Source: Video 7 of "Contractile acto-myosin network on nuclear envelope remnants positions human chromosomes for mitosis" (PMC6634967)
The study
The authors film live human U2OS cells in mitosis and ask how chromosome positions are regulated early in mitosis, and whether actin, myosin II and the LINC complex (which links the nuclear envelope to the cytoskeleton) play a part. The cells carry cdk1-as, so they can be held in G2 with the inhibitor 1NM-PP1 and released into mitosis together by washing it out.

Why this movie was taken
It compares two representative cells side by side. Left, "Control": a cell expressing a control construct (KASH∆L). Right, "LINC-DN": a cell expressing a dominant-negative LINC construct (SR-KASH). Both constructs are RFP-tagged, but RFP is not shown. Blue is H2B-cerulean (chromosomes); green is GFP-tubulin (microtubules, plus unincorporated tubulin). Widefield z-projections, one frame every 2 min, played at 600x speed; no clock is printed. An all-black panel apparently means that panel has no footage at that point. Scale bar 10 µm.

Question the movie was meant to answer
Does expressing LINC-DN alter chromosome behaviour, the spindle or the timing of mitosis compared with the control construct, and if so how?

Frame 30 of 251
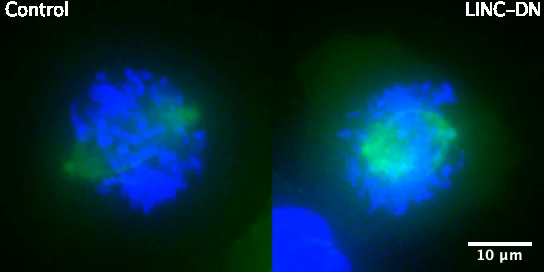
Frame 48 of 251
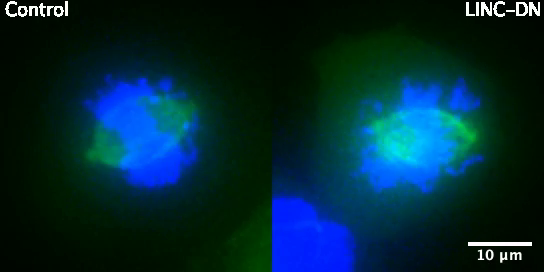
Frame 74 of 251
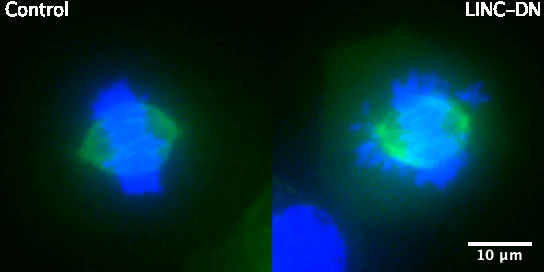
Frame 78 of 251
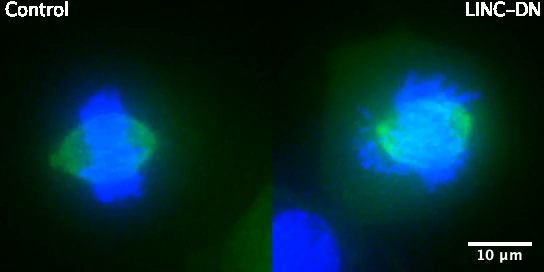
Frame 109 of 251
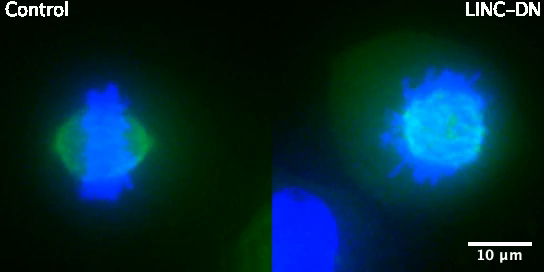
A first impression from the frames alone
Polar chromosomes persist in the LINC-DN cell while the control clears both poles. Seen: the control's polar regions are almost free of H2B by about frame 74. In the LINC-DN cell, clusters stay beside or beyond the poles until about frames 95-106, although its envelope broke down first. They dwindle over successive time points, so they are carried in late rather than permanently lost. Inference: LINC coupling may move peripheral chromosomes to where the spindle can capture them. This is the difference the comparison was designed to reveal, but starting shape, cell rounding and centrosome position also differ between the cells.

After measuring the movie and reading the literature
Chromosomes linger behind spindle poles without nuclear tethering
In the one filmed cell whose nucleus-to-cytoskeleton link was blocked, some chromosomes stayed behind a spindle pole for about half an hour while the one control cell cleared its poles in about ten minutes, which the authors already report and count.

The test that would show cause cannot be run here: no actin channel, projections only, one cell per arm. What follows is a confirmed difference between two cells and a mechanism taken from the paper.

When the nuclear envelope breaks down, chromosomes behind a spindle pole are badly placed: the spindle grows away from them. The file repeats every image six times, so frames 30-106 are 13 time points, 10-34 min. With poles marked by hand, the control (1 of 1) has no H2B beyond either pole at 7 of 7 time points from 16 min. The LINC-DN cell (1 of 1) keeps 7.8-18.0 µm² beyond its left pole at 15 of 15 time points, 6-34 min. The control broke down about 4-6 min later, so it cleared in roughly 10-12 min of its own time. The difference survives other thresholds and pole lines, except that under the strictest setting the LINC-DN signal vanishes at 16-20 min.

Three details need narrowing. The right pole holds much chromatin only around 24-26 min. Dwindling appears only more than 2 µm beyond the left pole after 28 min, not at the pole line. The episode's end is hidden as the spindle turns end-on, from about 32 to 60 min. One off-plate piece persists from about 62 min into anaphase; its origin cannot be traced.

Starting pole position is the main rival, since LINC disruption can misplace centrosomes (PMC7262599). The LINC-DN left centrosome starts 1.1-1.9 µm inside the nuclear outline, but the control's right one is also inside by 0.2-2.6 µm and that pole still clears. The source found no significant population difference. It may contribute; alone it is unlikely.

None of this is new. Figure 5A shows these two cells with arrows on the same clumps and on the leftover piece. The text names back-of-spindle chromosomes; Figure 5D counts them (37 and 31 cells, p=0.0007), a supplement ties them to slower congression, myosin II inhibition reproduces them, and Figure 6 draws them. A 2026 paper from the same group measures shrinking polar volume (PMC13258745). Two other inhibited cells agree by eye, without pole markers; one control also shows a brief off-plate mass.

A small residue concerns scoring: the example is marked congressed with a flagged chromosome off the plate. Verdict: core observation confirmed with corrections, already in the source, low interest.

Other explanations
1) Starting pole position. For: LINC disruption misplaces centrosomes before breakdown (PMC7262599); pole distance at t=3 is 15.0 against 19.5 µm; 7.8 µm² is behind the left pole from t=3. Test run: the LINC-DN left centrosome is 1.1-1.9 µm inside the projected outline at t=0-2, the control left 1.2-1.8 µm outside. Against: the control right centrosome is also inside (0.2-2.6 µm), had 17.0 µm² behind it at t=3, and still cleared by t=8; a Video 2 cell without LINC-DN has a centrosome well inside too; the source found no significant difference in centrosome distance (n=33 vs 35) or spindle deviation (p=0.62). Contributes here: 0.35; sole cause: 0.08.

2) Spindle tilt in projection. For: the spindle foreshortens and turns end-on by 32-34 min, so late area is partly geometric and the end of the episode hidden. Against: at 24-30 min clumps stand beyond a recognisable pole and the authors mark the same ones. Distorts timing: 0.8; explains the whole effect: 0.05.

3) Ordinary cell-to-cell variation. For: one cell per arm; some controls have back-of-spindle chromosomes at 20 min. Against: the population difference. Sole cause: 0.08.

4) Display, focus, pole marking or repeated frames. Thresholds and pole shifts do not remove the cell difference, except at t=8-10 under the strictest setting. 0.02.

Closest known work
Nearest: PMC6634967 (source, opened). Same cells, observation, interpretation and counts. Nothing biological is left as new; what remains is the behind-pole area over time for these two cells, the panel offset and the end-on gap.

PMC13258745 (Sheidaei et al. 2026, opened): same lab; contraction shrinks the space and chromosome volume behind the poles and helps polar kinetochores leave. Differs: acute local light-activated myosin inhibition, not LINC-DN. Covers most of the reader's proposed test.

PMC7262599 (Stiff et al. 2020, opened): LINC/actin disruption misplaces centrosomes before breakdown and raises segregation errors. The passages read do not describe polar chromosome clearance.

PMC9101661 (2022 review, opened): polar chromosomes, with actomyosin gathering; cites the source.

PMC6406671 (not opened, search result): polar chromosomes need CENP-E to align.

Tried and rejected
Plain brightness thresholds: low ones picked up widefield haze in the brighter LINC-DN cell (35-57 µm²), replaced by a local-contrast mask. Dwindling: no fall at the pole line, a fall only beyond 2 µm after t=14. Pole position as sole cause: tested and weakened, because the control right centrosome also starts inside the outline and still clears. Nuclear tubulin influx as an exact clock: limited to about 2 frames by blur and spindle signal. Plate axis ratios at t=0-5 are segmentation fragments, not used. Tracing the anaphase spot back to a polar chromosome failed because of the end-on view. Pole measurement in Videos 1, 4, 5: impossible, no marker.

